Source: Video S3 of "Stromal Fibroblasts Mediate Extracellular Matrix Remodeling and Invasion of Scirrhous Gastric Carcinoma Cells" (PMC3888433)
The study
The authors culture human scirrhous gastric carcinoma cells (line 44As3) and fibroblasts from the tumoral gastric wall of patients (CaF37), separately or together, on three-dimensional Matrigel, and examine how the cells behave and what happens to the matrix.

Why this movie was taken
It belongs to a set of three comparing carcinoma cells alone, fibroblasts alone and the coculture. By caption and file order this is the fibroblast-only culture, untreated. CaF37 cells carry CellTracker Green; the green varies in strength between cells, and some look nearly unlabelled. Red dots are 1.0 µm fluorescent polystyrene beads mixed into the Matrigel as position markers for the matrix. The grey background appears to be a transmitted-light image. Single panel, one frame every 5 min for 8 h 45 min; time since plating is not stated. No scale bar or clock is visible in the frames supplied.

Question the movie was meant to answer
How do fibroblasts cultured alone behave on Matrigel, and do the beads in the matrix change position, and if so where and how?

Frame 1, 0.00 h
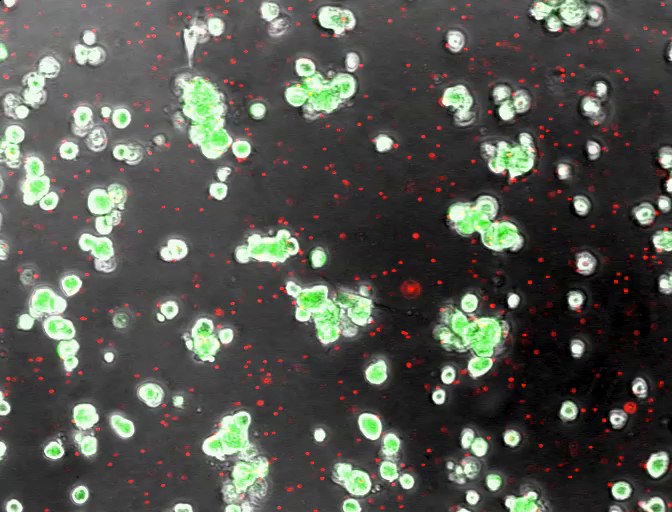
CaF37 fibroblasts from a patient's gastric tumour wall sit here on Matrigel, a soft, laminin- and collagen IV-rich basement-membrane gel. In other work, fibroblasts grip such matrix through integrins and pull on it with actomyosin, under Rho/ROCK control. On a compliant gel that pull can deform the substrate, draw neighbouring cells together and transmit strain over many cell lengths. The embedded beads make this readable: beads converging on cells would indicate contraction, a shared drift of the whole field would not, and beads that stay put would suggest little net deformation. With no carcinoma cells present, any displacement should come from the fibroblasts themselves or from passive settling of the gel.

At this moment most fibroblasts have hardly spread. They are rounded and refractile, either single or piled into compact clusters, which suggests weak or early adhesion, though soft Matrigel itself also favours rounding. The clusters could be incompletely dissociated cells or the product of earlier aggregation. One cell near the top is already spindle-shaped, with a process tapering toward a large cluster. A faint line leaving the central cluster could be a thin protrusion or a strained strand of matrix. Beads lie scattered between the cells at several depths, with no obvious gathering around clusters; this is the baseline for judging movement.

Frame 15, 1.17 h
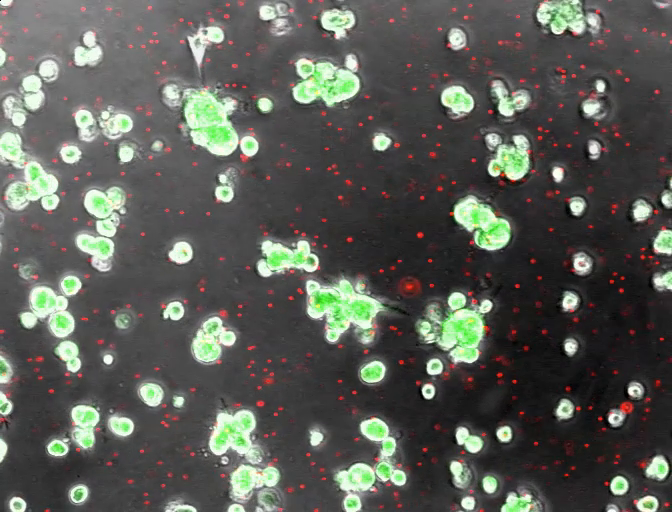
The fibroblasts are already pulling on the gel while they strengthen contacts with each other, although most still do not spread. Lobed clusters become smoother and more rounded, as the large one below the spindle cell and the cell pair-like group right of centre show. A single cell beside the central cluster moves into it by about 0.75 to 1 h, and the central cluster and its right-hand neighbour draw closer. Cadherin adhesion and cortical actomyosin probably drive the compaction, though no marker here tests this.

The central cluster now tapers into the line pointing at that neighbour, which favours a cell protrusion over a bare matrix strand, but a strained strand remains possible. The spindle cell broadens into a wedge and keeps its process, while beads around it shift slightly toward the cluster it points at.

Beads on the two outer flanks of the central pair move toward each other, by half to nearly one cell diameter close in and less farther out. Isolated rounded cells on the right travel inward at about the same pace as the beads beside them, so the gel is probably carrying them. Beads in the far corners barely move. Opposed motion that fades with distance points to local contraction, not drift or settling. The out-of-focus bead hardly moves, and it sits close to where the two flows meet.

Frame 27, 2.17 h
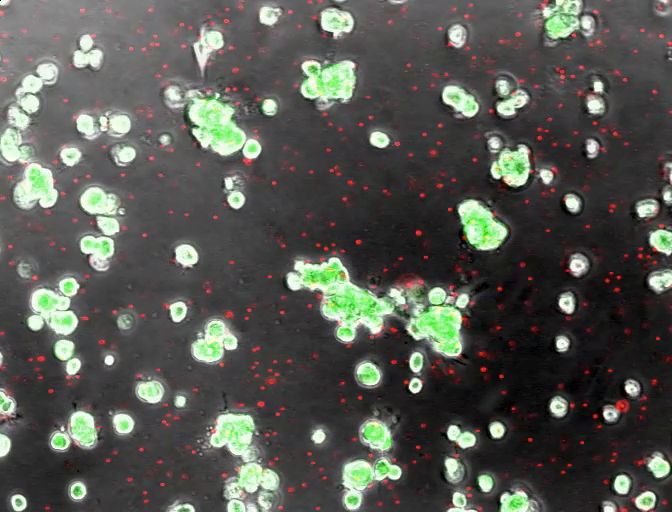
The fibroblasts now pull harder on the gel, and they gather towards the central clusters. A taut strand appears between the central cluster and the smaller one above it by about 1.3 h, and the smaller cluster slides in and joins by about 1.7 h. The right-hand neighbour moves inward more steadily, with faint cells from its edge filling the gap.

Isolated rounded cells that show no protrusions shift too: those below the right-hand neighbour move clearly inward, those farther right move less, and some to the left move the opposite way, also inward. Several keep pace with the beads beside them, which suggests that the gel carries them. Beads on the two flanks move toward the pair by up to about one cell diameter in this hour, whereas beads directly above it barely shift or rise slightly. The gel is therefore shortening mainly along the line joining the two clusters, as expected if they pull on each other through it. Motion that is opposed on the two sides and fades with distance favours local gel contraction. Dark radial streaks beside the right-hand cluster probably mark strained matrix. Actomyosin traction is the likely motor, untested here.

Elsewhere, two-lobed clusters fuse into compact masses, so cell–cell cohesion continues alongside traction.

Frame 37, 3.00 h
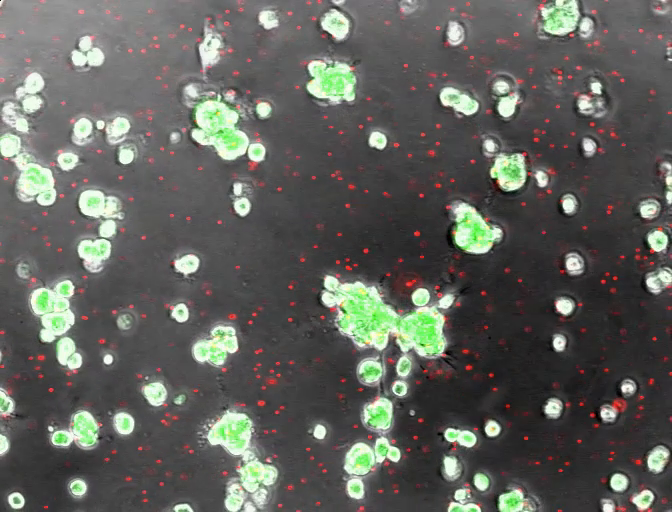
The fibroblast clusters now link mechanically, closing on one another as the gel between them is drawn in. The central cluster and its right-hand neighbour meet by about 2.75 h, as the cells between them are absorbed or hidden. A narrow waist remains, so they have joined without yet rounding up together, while the central cluster's outer arm shortens.

A dark strand linking the central cluster to the cluster below is faint at 2.33 h and distinct by 2.58 h, and that lower cluster moves up steadily. Beads below the central cluster, nearly still before, start to rise as the strand appears and climb by more than half a cell diameter, so a second axis of pull has opened. The strand carries no visible CellTracker, which favours aligned, tensed matrix, although a thin protrusion could be too dim to see. Rounded cells beside it are carried inward, while flank beads still converge and those just above the central cluster now move down toward it, all consistent with gel strain, probably from actomyosin traction. The out-of-focus bead stays put while sharper beads near it descend, so deeper gel may be strained less.

Far cells and beads at both margins also share a small leftward shift, so some drift is now added to the pull.

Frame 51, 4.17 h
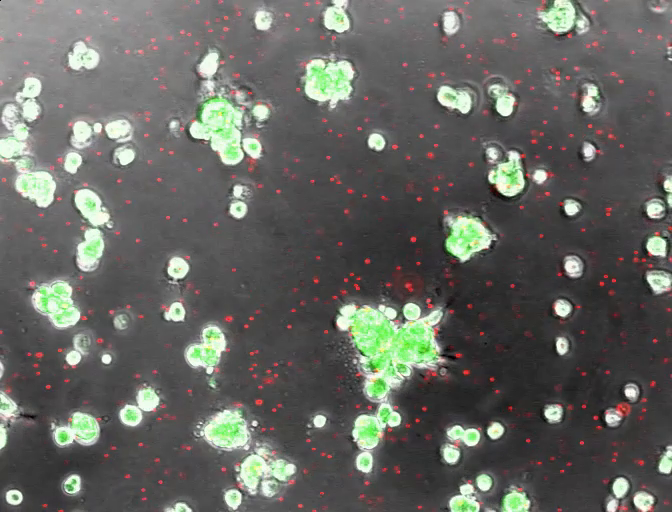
The fibroblasts keep drawing their neighbours in along a mechanically linked chain, and the central mass grows by fusion. The lower cluster climbs toward it fastest before about 3.6 h, slowing as it docks. The small cells flanking the strand become packed into the closing gap, and the waist between the two joined clusters fills. The next cluster down and its companion cells follow upward, so tension probably passes along the line through matrix, cell contacts or both.

The pull now runs along this chain. Beads below the central mass rise by more than one cell diameter and those just above it descend by nearly one, while those farther up move less and the out-of-focus bead barely shifts. The earlier inflow from the flanks stops at about 3 h, once the two central clusters have met. This supports local contraction of the upper gel, probably driven by actomyosin. Rounded cells and a small cluster to the left now move away from the centre, and the beads around them move the same way, so the gel itself is shifting; only beads next to the mass hold. Beads at the lower right also move slightly outward, which drift alone would not give. Pulling by other clusters or recoil of the gel could explain it.

The spindle cell has rounded up, lost its process and moved toward the cluster below, which suggests retraction rather than lasting spreading.

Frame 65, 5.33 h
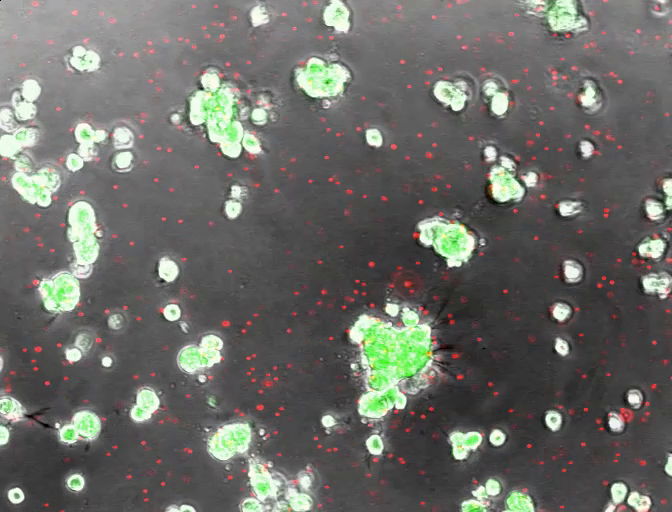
The fibroblasts now finish joining the central chain and round it into one mass. The cluster below climbs steadily, broadens against the mass and docks by about 5.17 h, with the cell beneath it following upward. The left arm draws in and the groove between the original two clusters fills, consistent with cohesion and cortical tension minimising free surface.

On the right flank, dark radial spikes become longer and more numerous as the mass compacts. They probably mark matrix bundling under increasing traction, although fine protrusions without visible tracer remain possible.

Beads beneath the docking cluster still rise by about half a cell diameter and those above the mass descend by about a quarter, while the out-of-focus bead stays put. Gel is therefore still drawn in along the chain, though more slowly than before; elsewhere around the mass the beads shift little, so cell–cell rearrangement now contributes much of the compaction.

Traction also appears to have other centres. On the left, two clusters fuse into a column while the one below moves up to meet them, and beads below it rise too, which strengthens local pulling as the reason nearby cells moved away from the centre. At the lower left, a dark strand branches towards a cell pair. Lower-right cells and an embedded bead shift slightly downward together, perhaps drift or an off-field pull.

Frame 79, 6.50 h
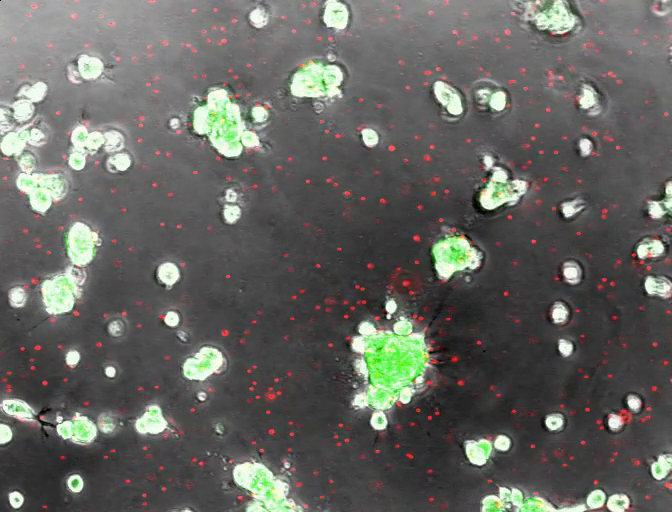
The fibroblasts turn the central chain into one compact mass. Its lower lobe draws in, so the mass becomes blunt-edged with rounded cells around its rim, and the cell beneath rises to touch it. A lone cell at the lower left stretches into a taper toward the mass by 5.75 h, makes contact by about 6 h and is then drawn against the margin. Most beads beneath it follow the same way but less far, so it probably crawls or pulls through its own protrusion, beyond passive carriage by the gel.

The strongest gel movement now belongs to a second focus. Two clusters at the lower edge fuse while beads and cells on their upper-left side move down together, by nearly one cell diameter close to the clusters and less higher up, away from any direct path to the centre. Gel over much of the lower left is thus drawn toward this focus. At the lower right, cells move left toward an edge cluster, with a strand between them by 6.33 h, while others approach from the opposite side; this favours the edge pull over drift I allowed earlier.

Around the central mass, beads below still rise by about half a cell diameter, while those above descend by a quarter or less, little more than the field's shared shift. Its spikes persist, consistent with sustained tension.

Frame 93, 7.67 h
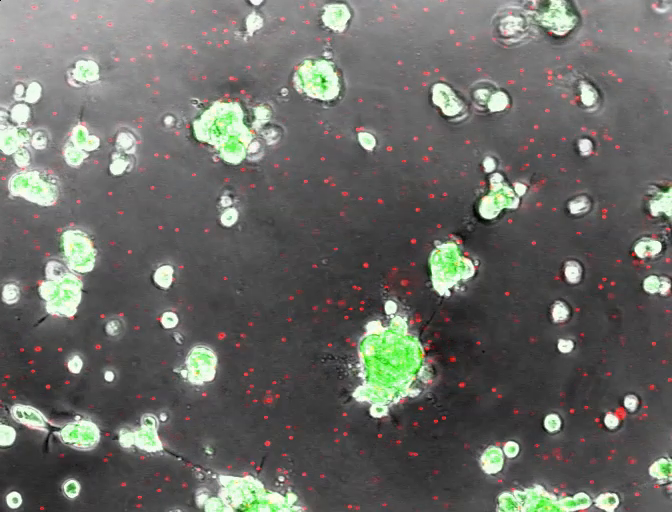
The fibroblasts now extend their mechanical links between clusters while each aggregate rounds up. At the lower left, a strand forms between a dim cell and its triangular neighbour by 6.67 h. The cell stays beside the original pair until about 7.3 h, then crosses and meets that neighbour by about 7.4 h, covering about one cell diameter within 5 min. Beads around it move only slightly. A second strand from the triangular cluster toward the lower-edge mass grows distinct over the same period. A transfer this abrupt suggests release from one contact and a snap along the tensed link, rather than steady crawling or slow carriage by gel.

The cluster above and to the right of the central mass sends a taper toward it, joined by a dark strand, and moves slightly closer. The mass's other right-hand spikes become less obvious, perhaps as tension is redistributed into this link. Aligned matrix or thin protrusions remain possible.

Elsewhere a two-lobed cluster rounds into one. Gel on the lower left keeps moving down toward the lower-edge mass until about 7 h and then stalls, while beads in most of the field share only a small leftward shift, probably drift. Local cell rearrangement now exceeds broad gel flow.

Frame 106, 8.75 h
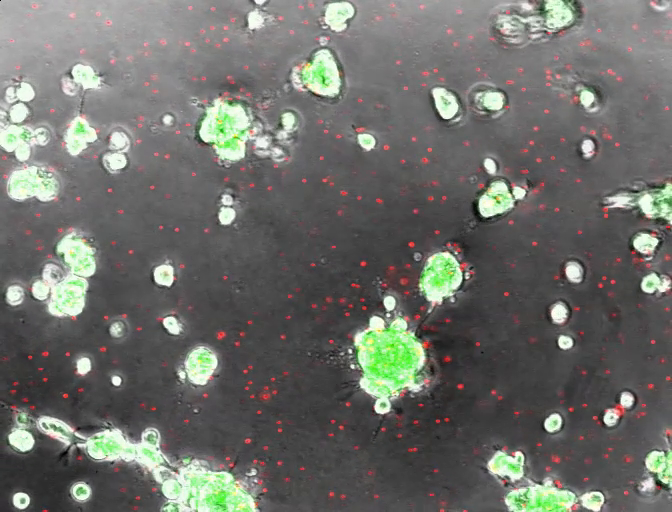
The fibroblasts close the lower-left chain into a nearly continuous cord. The dim cell's former partner cluster and the triangular cluster join between about 7.8 and 8.2 h, then the linking strand shortens until they almost meet the lower-edge mass, which moves toward them. The gel shortens with the cord from both ends: isolated cells and beads to its left shift right by over half a cell diameter, while beads just beyond the lower-edge mass are dragged left by more than one, one of the fastest bead movements seen. Beads in much of the rest of the field only creep left. So opposed gel strain, probably driven by actomyosin, has resumed here alongside cell rearrangement.

Links can be rapid: at the right edge, a lone cell lengthens by about 8.1 h, touches the edge cluster by 8.42 h and pulls its rear up behind it. Beads along its path hardly move, so it crawls or pulls itself across instead of being carried by the gel. The central mass's right-hand neighbour rounds up and moves closer along its strand.

Cohesion is not uniform. A cell rounds out from the left column as a dark spike fades, consistent with lost tension or retraction, and companions move away from the upper cluster. Overall, fibroblasts alone gather into compact, tethered aggregates and displace beads locally and unevenly.

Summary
Fibroblasts adhere to one another and to a compliant gel, so their pulling can both compact clusters and drag the substrate and its passengers. Actomyosin is the probable motor, but it was not tested here. At 0 h, CaF37 cells were mostly rounded, single or clustered. Over the first 1.17 h clusters compacted while beads and isolated cells on both flanks already moved toward the central pair of clusters. From about 1.3 h strands appeared between clusters and the inflow grew stronger. The two main central clusters met by 2.75 h, and the flank inflow stopped at about 3 h. From about 2.3 h a strand linked them to the cluster below, and the gel there began to rise with it; a first cluster docked by about 4 h and the next by about 5.17 h. By 6.5 h the whole had become one compact mass with radial spikes. Other foci then became active: clusters fused at the lower edge and on the left, gel over the lower left was drawn to the lower-edge mass, and between 6.67 and 8.75 h a chain there joined into a nearly continuous cord. Most cells never spread lastingly; many small, isolated ones stayed round throughout.

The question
The movie answers this largely. Fibroblasts alone gather, fuse and round into aggregates linked by strands (0, 2.17, 4.17, 6.50 and 8.75 h). Beads do change position, but locally and unevenly. Beads on the flanks of the central pair converged from 0 to about 3 h, at up to about one cell diameter per hour. Beads below it rose from about 2.3 h, fastest between 2.75 and 3.75 h, and those just above descended from about 2.2 to 4.2 h. Later, beads moved toward the lower-edge mass (about 5 to 7 h) and then along the lower-left cord (after 7.6 h). Distant beads shared only a small drift. Opposed motion that fades with distance supports local gel contraction. In the companion movie of carcinoma cells alone, bead displacements were less than half as large once shared drift was removed; in the coculture they were larger and spread over the field, although many beads there could not be followed. These are single movies without a scale bar, depth information or a cell-free gel.

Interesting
1. Dark strands without visible CellTracker often link clusters that later approach (2.58 h below the central mass; 6.67 h onward at the lower left). Below the central mass, beads began to move when the strand appeared. The strands could be tensed matrix guiding assembly, or thin protrusions. In models of fibrous collagen, contracting clusters create dense aligned bands that join them [PMC11244807]; whether Matrigel does so is not shown here. I am fairly confident that they carry tension and unsure what they are made of. Laminin or collagen IV labelling, a membrane dye and laser cutting with recoil would distinguish these.

2. Cells join clusters in two ways. Several rounded cells drift in with the beads beside them, so the gel carries them. Others elongate and join within about half an hour (near 6 and 8.4 h), and at 8.4 h the beads along the path hardly moved. Passive carriage versus active crawling is therefore well supported for these few cells. Live F-actin imaging and integrin blocking would test the mechanism.

3. The out-of-focus bead near the centre moved with its neighbours until about 2.2 h, where the two flank flows met, but then stayed put while sharper beads near it descended by about half a cell diameter. Strain may be confined to the upper gel, but blurred beads elsewhere did not lag consistently. Confidence is low, as this is one bead of unknown depth. Confocal three-dimensional bead tracking with and without ROCK or myosin inhibition would test it.

